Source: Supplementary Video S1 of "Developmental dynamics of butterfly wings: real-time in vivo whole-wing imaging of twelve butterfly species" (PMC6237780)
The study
The authors film whole wings in living butterfly pupae of twelve species to document how the wing tissue and its colour pattern develop. In most species they use the forewing-lift method: soon after pupation the right pupal forewing is lifted with forceps, and the exposed wing surfaces are covered with transparent plastic wrap.

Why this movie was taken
It is the first recording of the peacock pansy, Junonia almana, reared from wild-collected butterflies. One pupa is seen in a single view, with the ventral forewing and the dorsal hindwing exposed. The wings are not labelled in the first frame; the flap turned away from the body, at right, is presumably the lifted forewing, and the hindwing lies on the body to its left. No dye or reporter is used: colours are natural, photographed with a digital camera and macro lens. The forewing was lifted within 30 min of pupation and recording began within 1 h; one still was taken per minute. No clock or scale bar is visible in the supplied frames, and the real time per movie frame is not stated.

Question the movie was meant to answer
How do the size, outline, movement, transparency and colour of the two wings change during pupal life, and when and where does each change occur?

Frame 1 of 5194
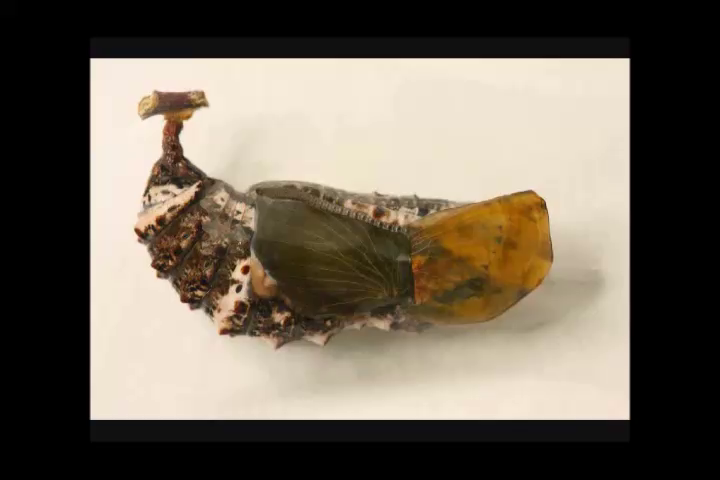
The system is a young peacock pansy pupa, hanging by its cremaster at the abdominal tip, with two wings exposed that would normally lie stacked against its side. Each wing is a flat sac of two epithelial sheets, with haemolymph and air-filled tracheae running in the spaces between them. In butterflies generally, some of these epithelial cells become scale cells, which extend flattened cuticular projections and fill them with pigment only late in pupal life. Lifting the forewing uncovers its ventral face and the dorsal hindwing, so the experiment can follow when each wing changes in outline, movement, clarity and colour.

At this point, the wings are still unpatterned tissue. The hindwing shows pale tracheae fanning from its base toward the margin, with no eyespots or bands; its dark olive tone probably comes from the body beneath the translucent epithelium. The forewing's amber ground and dark blotches probably belong to pupal cuticle on its far side, and a few tracheae enter at its base. The body cuticle is already strongly patterned, and a beaded antenna runs beside the hindwing. A pale, soft bulge at the hindwing's edge is probably body tissue under thin cuticle that the forewing would have covered.

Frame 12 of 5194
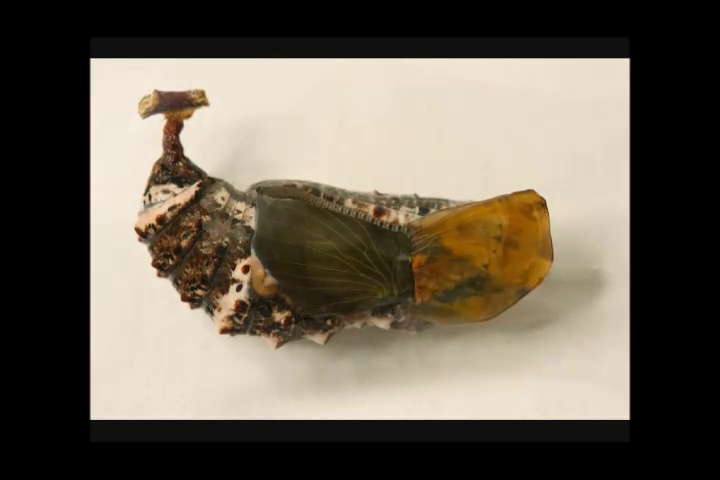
The hindwing's air supply is now easier to trace: its tracheae run as sharper, paler lines from the base out toward the margin, most clearly in the half nearest the antenna, and the tissue at their root looks greener. The branches keep the same layout, so this is the existing network becoming more visible, not new branches growing. Air scatters light strongly, so tracheae that are still replacing fluid with gas after the moult would brighten like this, and a clearing epithelium or a shift of haemolymph could add to it. However, the lighting changes and a greyish sheen over the hindwing weakens over the same interval, so much of the gain may be optical.

Neither wing changes its outline or develops colour pattern, and the pale bulge beside the hindwing stays in place. The wings have not visibly expanded, contracted or begun pigmenting in this short early interval.

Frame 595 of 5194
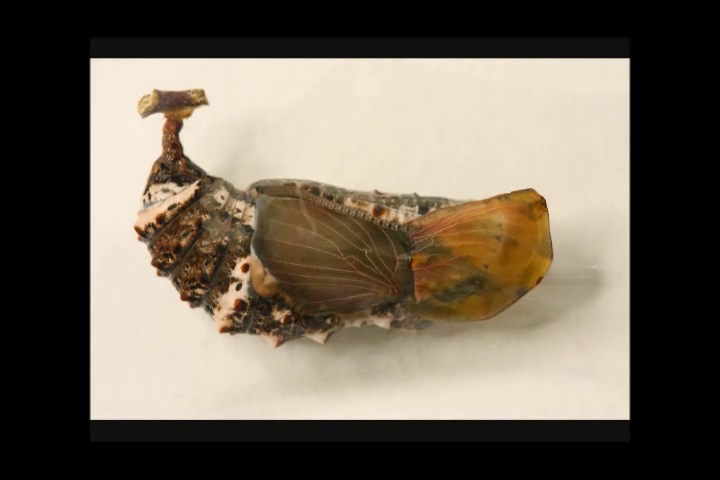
The hindwing begins to pulse late in this interval: its tracheal tree jerks toward the distal margin and springs back at least three times between frames 433 and 505. The largest displacement, near the root, is about 2% of the wing's visible length, while the antenna and neighbouring cuticle stay still, so the movement is internal. In the related Junonia orithya, slow contraction pulses like these were considered too slow and rare for the heart, and either wing tissue or flight muscle may drive them (PMC3931798).

Both wings' air supplies also become more distinct, probably as tracheae fill with gas and the tissue around them changes. Hindwing branches keep their layout but grow crisper to the margin, and forewing tracheae can now be followed well out along the leading edge, although growth and improved visibility cannot be separated.

The tracheae redden, beginning at the hindwing root, while the hindwing shifts from olive to brown. A late warm drift in the lighting adds to this, but the root reddens first. Epithelium, haemolymph or tracheal wall could be responsible; scale pigment is unlikely, since the tone is diffuse. Neither wing clearly changes its outline.

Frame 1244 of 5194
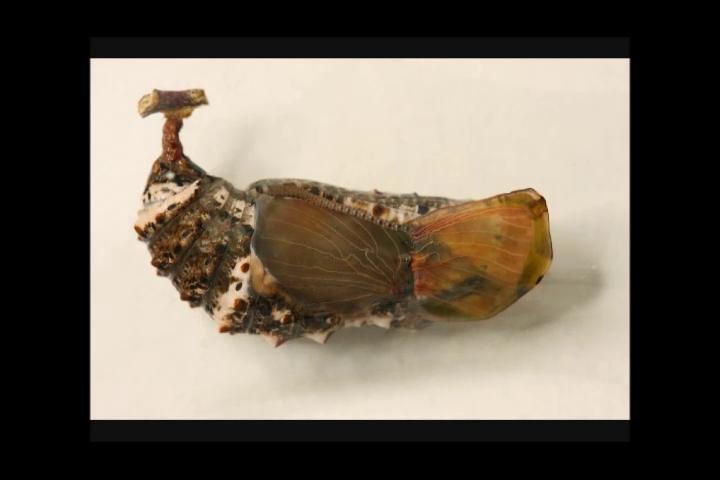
The forewing's ventral epithelium is probably drawing in from the wing periphery while the hindwing keeps pulsing. A reddish, more opaque sheet gains an inset distal edge, faint at first and sharp by about frame 950. Toward the leading side that edge creeps basally by about 4% of the exposed forewing length, while the cuticle case holds its outline. Because the edge moves, clouding alone is a poor explanation. In a lycaenid butterfly, the ventral epithelium likewise retreats first and leaves the larger dorsal one visible beyond it (PMC8320941), so the yellow-green rim here may be dorsal tissue and fluid within the case. Death of peripheral cells could also contribute.

The tracheae become wavier near the forewing base, as if slackened, which fits a shrinking sheet. The hindwing's tracheal tree jerks toward the margin and back at least five times, at uneven intervals, and smaller twitches appear at the forewing base after about frame 900. Hindwing tracheae also look slightly wavier and its distal edge greyer, so it may be retracting too. Neither wing shows scale pattern.

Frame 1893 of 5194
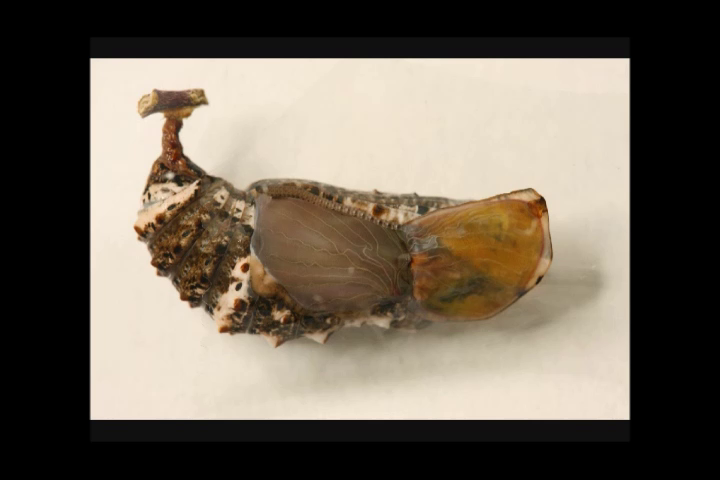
The forewing's two boundaries converge, as though its upper and lower epithelia were being matched in size. The inset margin holds until about frame 1450, then travels outward by about 7-10% of the exposed wing length. Over the same period the outer border of the yellow-green zone withdraws from the case rim, and the two meet by about frame 1650-1720 as a smooth, rounded edge. The emptied strip turns pale, so the wing now ends short of its case. In a lycaenid, the ventral sheet re-expands while the dorsal one still shrinks, and the two then coalesce (PMC8320941); the same process is probable here.

The hindwing pulses most regularly now, with at least nine jerks between frames 1261 and 1684, then becomes nearly still by about 1800. Fine transverse ripples appear between its central tracheae and later fade, perhaps folds in the compressed sheet, and a faint line forms inside its distal edge, suggesting that it retracts too. As pulsing ends, the hindwing shifts to a milky grey-mauve and its tracheae grow wavier and fainter, plausibly because early scales scatter light. Forewing tracheae lose their red and stay tangled at the base. No colour pattern has appeared.

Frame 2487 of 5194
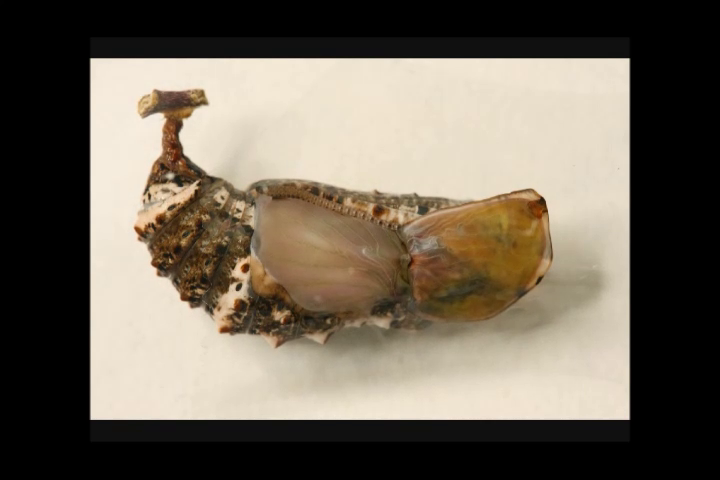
The hindwing is turning from a translucent sheet into an opaque one. It whitens steadily from grey-mauve to a pearly pinkish cream, hiding its tracheae first near the distal margin, then across the middle, while the loops near the root stay visible. Fading follows this veil, so the tracheae are probably being covered rather than lost. The likely cause is scale cells lengthening and laying down chitin: in other butterflies, unpigmented scales whiten the wing by scattering light before colour appears. This strengthens the scale-outgrowth reading, although thickening wing cuticle or clouded haemolymph could contribute. The pale streaks and faint tints follow no bands or eyespots, so pigment patterning is not evident.

The forewing clouds less: its blotches soften but still show, and its reddish base dulls. Neither outline clearly moves. The hindwing's two pale spots outlast nearby tracheae, suggesting they lie at or above the surface.

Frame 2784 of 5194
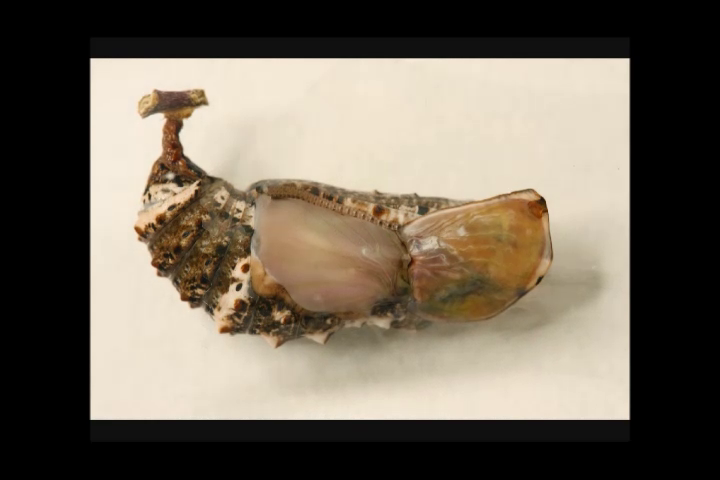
The forewing now joins the hindwing in clouding, although only in part. Its leading half brightens by roughly a quarter over the interval, proportionally faster than the mid-hindwing, and turns from yellow-green amber toward pale pinkish buff. Its trailing half changes less and the dark blotches grey but still show, so the wing remains translucent. Unpigmented scales growing and laying down cuticle are a plausible cause, as proposed for the hindwing, though wing cuticle or fluid could contribute. The hindwing continues to whiten gradually and hides more of its mid-wing tracheae, leaving mainly the root bundle and its loops traceable. Its diffuse pink follows no bands or eyespots, so it is not good evidence of pigment.

In the forewing, pale wavy lines also sharpen steadily from the base out across the amber ground. They are probably tracheae, or the vein spaces around them, thrown into waves as the sheet slackens or shortens, though surface folds could look similar. The basal tissue grows pinker and more silvery. Neither outline clearly moves, so any slackening is internal.

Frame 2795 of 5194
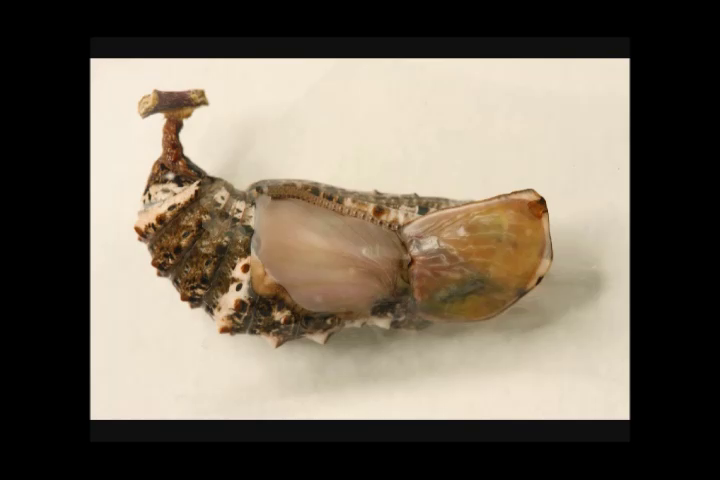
Neither wing changes measurably in this short interval, so the hindwing's whitening is a slow process with no detectable step here. The soft pale streaks across the mid-hindwing look slightly different, but the change is no larger than the ordinary frame-to-frame variation in this low-contrast region, which tends to rise and fall with fine texture in the empty background. It is therefore not good evidence that haemolymph, fat body or gut is moving beneath the wing. No large jerk of the tracheal tree, like those seen before whitening, occurs.

The lines fanning from the hindwing root remain visible, so the wing still transmits some light there, and its veil is incomplete. The margin and the two pale spots hold their positions.

The forewing's wavy lines, pink base and blotches are essentially unchanged, and its slackened look persists. Neither outline moves, and no eyespot or band has appeared.

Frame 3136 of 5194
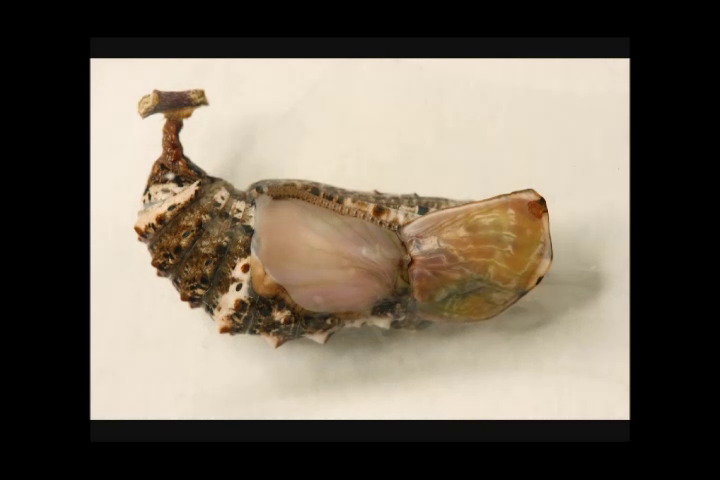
The forewing sheet is buckling further inside a boundary that does not move. The pale wavy lines brighten and become traceable farther out, well into the distal half, and pale yellow, glossy bands now cross between them near the leading edge, mostly building up in the first half of the interval. Those cross-bands make surface relief more likely than wavy tracheae alone, although the lines still broadly follow the vein layout. Besides slackening, the epithelium may be gaining area within a fixed case, which would also force it to pleat; loss of the fluid that smoothed its surface could add to the effect. The leading half stops clouding early in the interval, and the dark blotches still show through, so this wing remains translucent.

The hindwing stays smooth and milky, and its whitening slows markedly. Its trailing half grows pinker, more than the mid-wing does, so lighting alone cannot explain the change, yet the pink has no band or eyespot boundary. Tissue or fluid seen through the veil is a possible source, and scale pigment remains unproven.

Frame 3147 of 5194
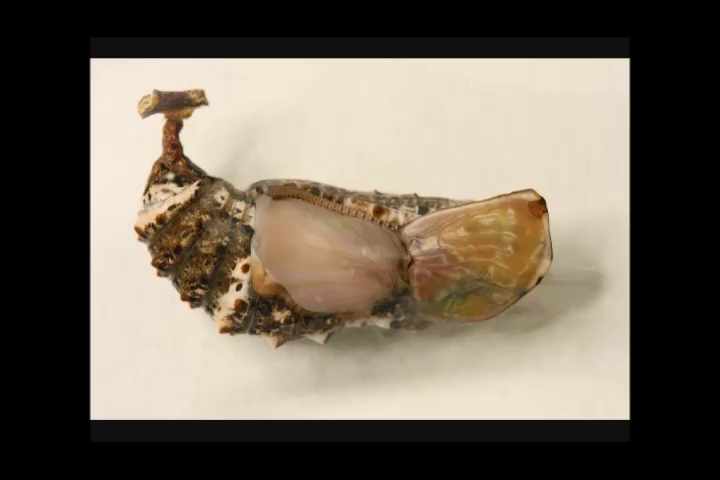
The hindwing has no detectable internal movement in these few frames, and both wings hold their state. The thin greenish lines running from the hindwing root beside the antenna look a little softer and a pale patch seems to emerge across the mid-wing, but fine detail in the body cuticle and empty background softens slightly at about the same time, so recording quality is the likelier cause. The root lines keep their positions and their pattern closely matches that of neighbouring frames, unlike the earlier pulses, which visibly displaced them. The clarity of the tracheae in any single frame is therefore a poor measure of how far the scales have grown.

The margin and the pale spot near the trailing edge hold still. The trailing half stays diffusely pink, without band or eyespot. The forewing's pleats, cross-bands and blotches keep their layout, so its buckling appears to be a lasting state of the tissue.

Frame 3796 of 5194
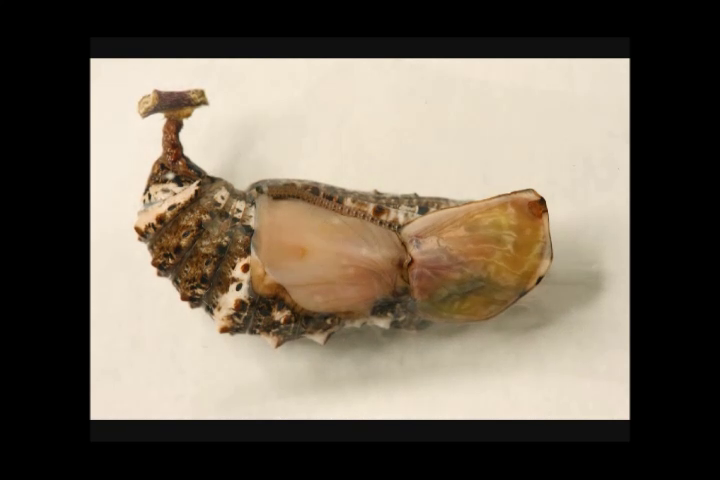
The hindwing is probably starting to pigment: a broad, faint orange smudge in its distal half strengthens late in the interval into a small, slightly hooked mark with a diffuse haze. The mark lies well behind the antenna-side edge, so its position and discrete shape fit the small posterior hindwing eyespot rather than the large anterior one. In the related *Junonia orithya*, an eyespot's red ring likewise colours before its black ring (PMC3931798). It is still a single mark, so material beneath the translucent wing could mimic it; persistence in place would support pigment.

Before that, the hindwing changes slowly and broadly. Its mauve-pink fades first, and the whole sheet drifts to creamy peach. Because the trailing-half pink did not last, it was probably not scale pigment. The peach could be dilute early pigment in this orange-winged species, but shifting lighting and body colour contribute. Root lines sharpen, so the veil still transmits light.

The forewing keeps its outline and pleats, though some pale lines and cross-bands soften. It shows no colour pattern, so the hindwing appears to lead.

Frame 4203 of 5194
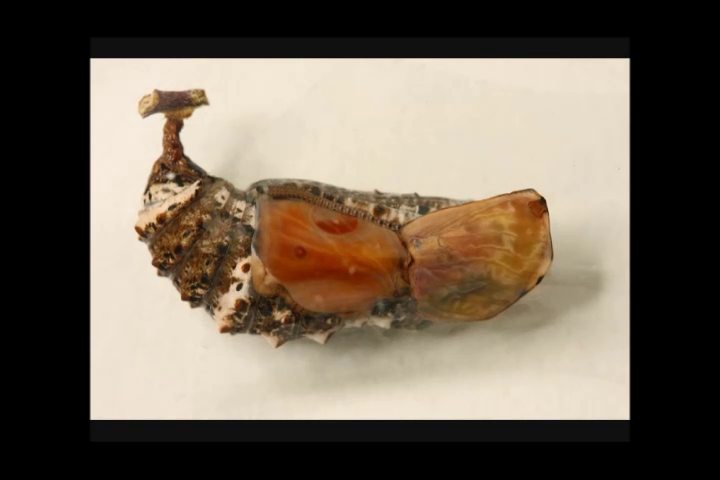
The hindwing is now filling its scales with orange-red pigment, so the first mark was real: it stays in place and condenses into a small red-brown eyespot. A larger orange patch soon follows near the antenna-side edge and deepens into a brick-red half-disc, its paler other half outlined by a faint ring; this is the large eyespot.

The background colours soon after, from diffuse orange around the eyespots and mid-wing to nearly the whole central and distal field, then deepens steadily. Ommochromes are the likely pigments, as in other *Junonia*, made as scale cells mature under regional patterning signals. Paler streaks roughly follow the veins, and the trailing sector lags behind a fairly sharp boundary, reaching only peach. No black rings have appeared; melanin usually comes later.

The forewing warms slightly but shows no pattern, while keeping its pleats. Neither outline moves, so pigmentation proceeds without visible expansion.

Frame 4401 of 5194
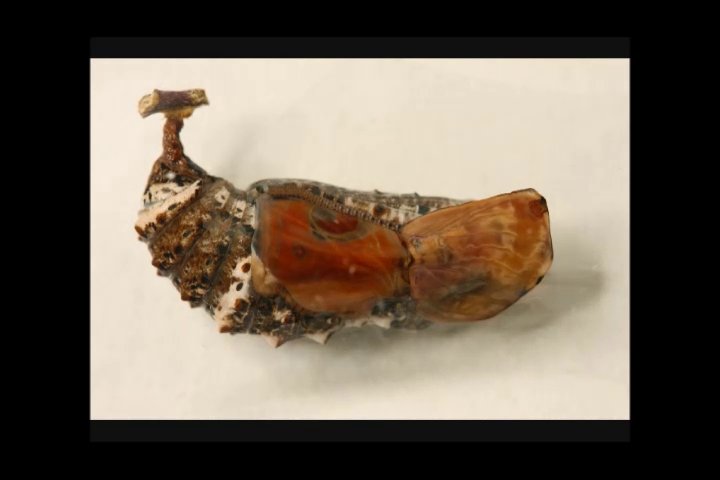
The hindwing is adding a second, darker pigment to its orange-red field, and the large eyespot leads. A pale ring first sharpens around its brick-red half-disc, then grey patches appear outside that ring and darken, while the unreddened half turns smoky grey. The small eyespot follows with a faint dusky halo, and grey smudges emerge near the distal margin. This is probably melanin hardening into scales that had stayed pale. It fits *Junonia orithya*, where an eyespot's red ring forms first and its black ring then starts in patches (PMC3931798). The ring stays pale, suggesting its scales follow a separate pigment programme from those on either side.

The background deepens steadily to rust, and the trailing sector moves from peach to orange-brown, so it was delayed rather than excluded.

The forewing loses its yellow-green and becomes orange-brown across most of its surface, with faint darker marks in its leading half close to the hinge. Its own scales are probably beginning to colour, although slightly dimmer lighting and underlying cuticle contribute. Neither outline moves, and the pleats remain.

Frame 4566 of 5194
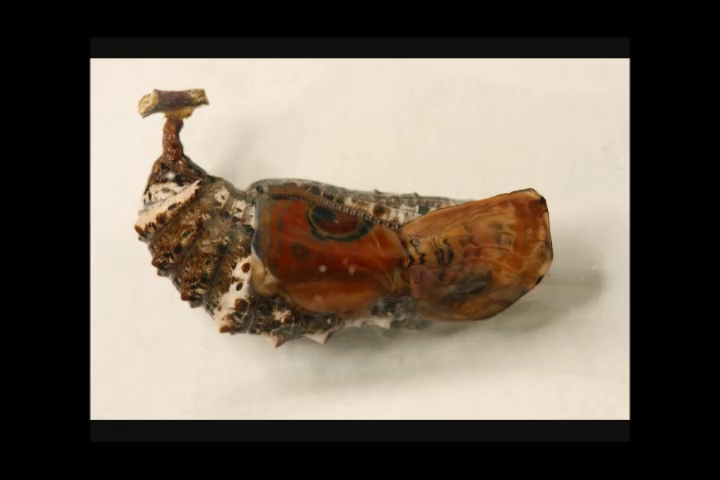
Melanin is now being laid down in both wings, at sites set out before the dark pigment appeared. On the hindwing, the separate grey patches outside the large eyespot's pale ring darken steadily and join into a nearly continuous blackish ring, while the unreddened half of its centre turns blue-black. The pale ring between them stays yellowish, so its scales continue to exclude melanin. The small eyespot gains its own dusky ring, and the marginal smudges resolve into dark lines parallel to the distal edge.

The forewing shows its first clear pattern: dark, wavy bars across the leading half, sharpest near the hinge and following more faintly farther out. They intensify in place, suggesting scales maturing in a base-to-tip order rather than pigment spreading. Because this wing has been translucent, some bars may belong to its hidden dorsal surface.

The hindwing background deepens only modestly, and its trailing sector stays lighter. Neither outline moves.

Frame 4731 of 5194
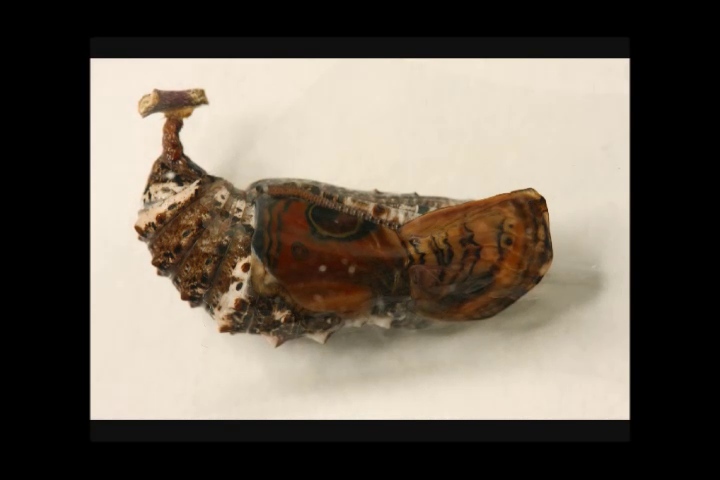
Melanin deposition is now sweeping across the forewing and completing the hindwing's margin. The forewing's basal bars sharpen first into black, jagged figures, then similar marks strengthen in mid-wing and toward the trailing half. A small distal eyespot gains a dark centre and ring, and the outer marginal bands blacken most clearly late in the interval. This supports a broadly base-to-tip wave of scale maturation, each element darkening in place on a prepattern. The old grey cuticle blotch still shows, so the wing is not fully opaque and some marks may belong to its dorsal surface. The pale distal pleat lines fade, probably masked by pigment rather than flattened.

On the hindwing, the marginal lines become bold, wavy black bands, and brown spreads from the root. The large eyespot's brick-red half darkens to maroon, probably as melanin joins the ommochrome, while its yellowish ring stays pale. Slightly dimmer lighting cannot explain such local changes. Neither outline moves.

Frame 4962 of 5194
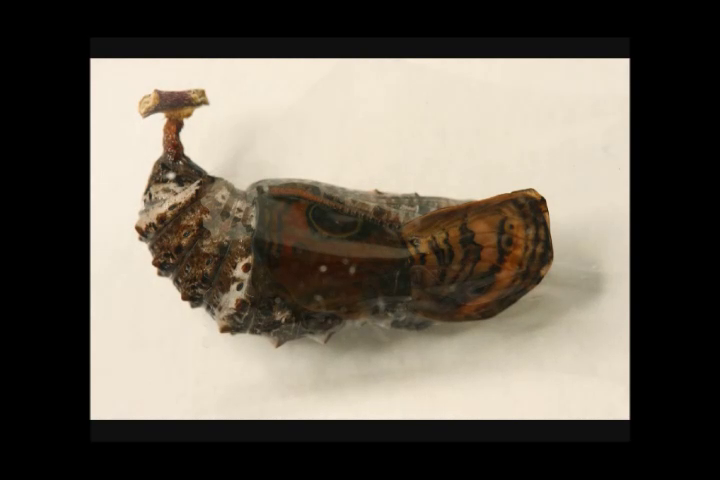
The hindwing loses contrast while the forewing gains it, as pigment completion overlaps with a general darkening of wing and body. The hindwing's dark brown spreads from the root and centre first. Its trailing sector keeps some orange through mid-interval, then it too turns near-black brown, while the small eyespot and marginal bands fade into the dark ground and the large eyespot's ring dims to olive. A pattern element fading into its surroundings is hard to explain by its own pigment alone. Fluid wetting finished scales would make them scatter less light and could mute the whole wing; more melanin in the ground could also contribute.

Late on, the pale bulge beside the wing, which has no wing scales over it, also darkens steeply, as do the pale ventral spines. That points to adult body cuticle and scales darkening beneath, and a translucent wing would transmit some of this change. The frames do not separate these causes.

The forewing's bars thicken and blacken against orange-tan ground, and its distal bands consolidate, completing the base-to-tip sequence. Neither wing expands, and the adult has not emerged.

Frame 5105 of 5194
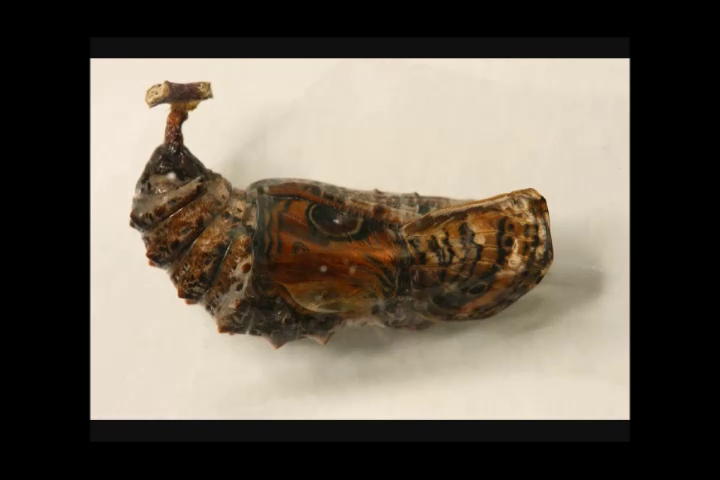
The butterfly is probably preparing to emerge: fluid around its finished scales appears to be giving way to air. Both wings stay nearly unchanged for most of the interval, then alter abruptly near its end, starting with the forewing. Cream distal patches brighten there first, crisp bars and eyespots follow, and the hindwing then turns from near-black to bright orange, its small eyespot and wavy marginal lines reappearing and long hair-like scales showing near the root. Every element returns in place, so the pattern had been hidden rather than lost. Dry scales scatter light far better than wetted ones, and resorption of moulting fluid before emergence is known in insects. The bulge beside the wing stays dark, so body darkening is a separate, lasting change.

Soon after the forewing patches brighten, the abdomen lengthens and its segments separate. The adult may be pumping haemolymph or taking in air, but this visible stretching cannot have started the clearing. The hindwing's pale spots hold still, as does one over the moving abdomen, so they probably lie on the wrap. Neither wing expands, and no adult has emerged.

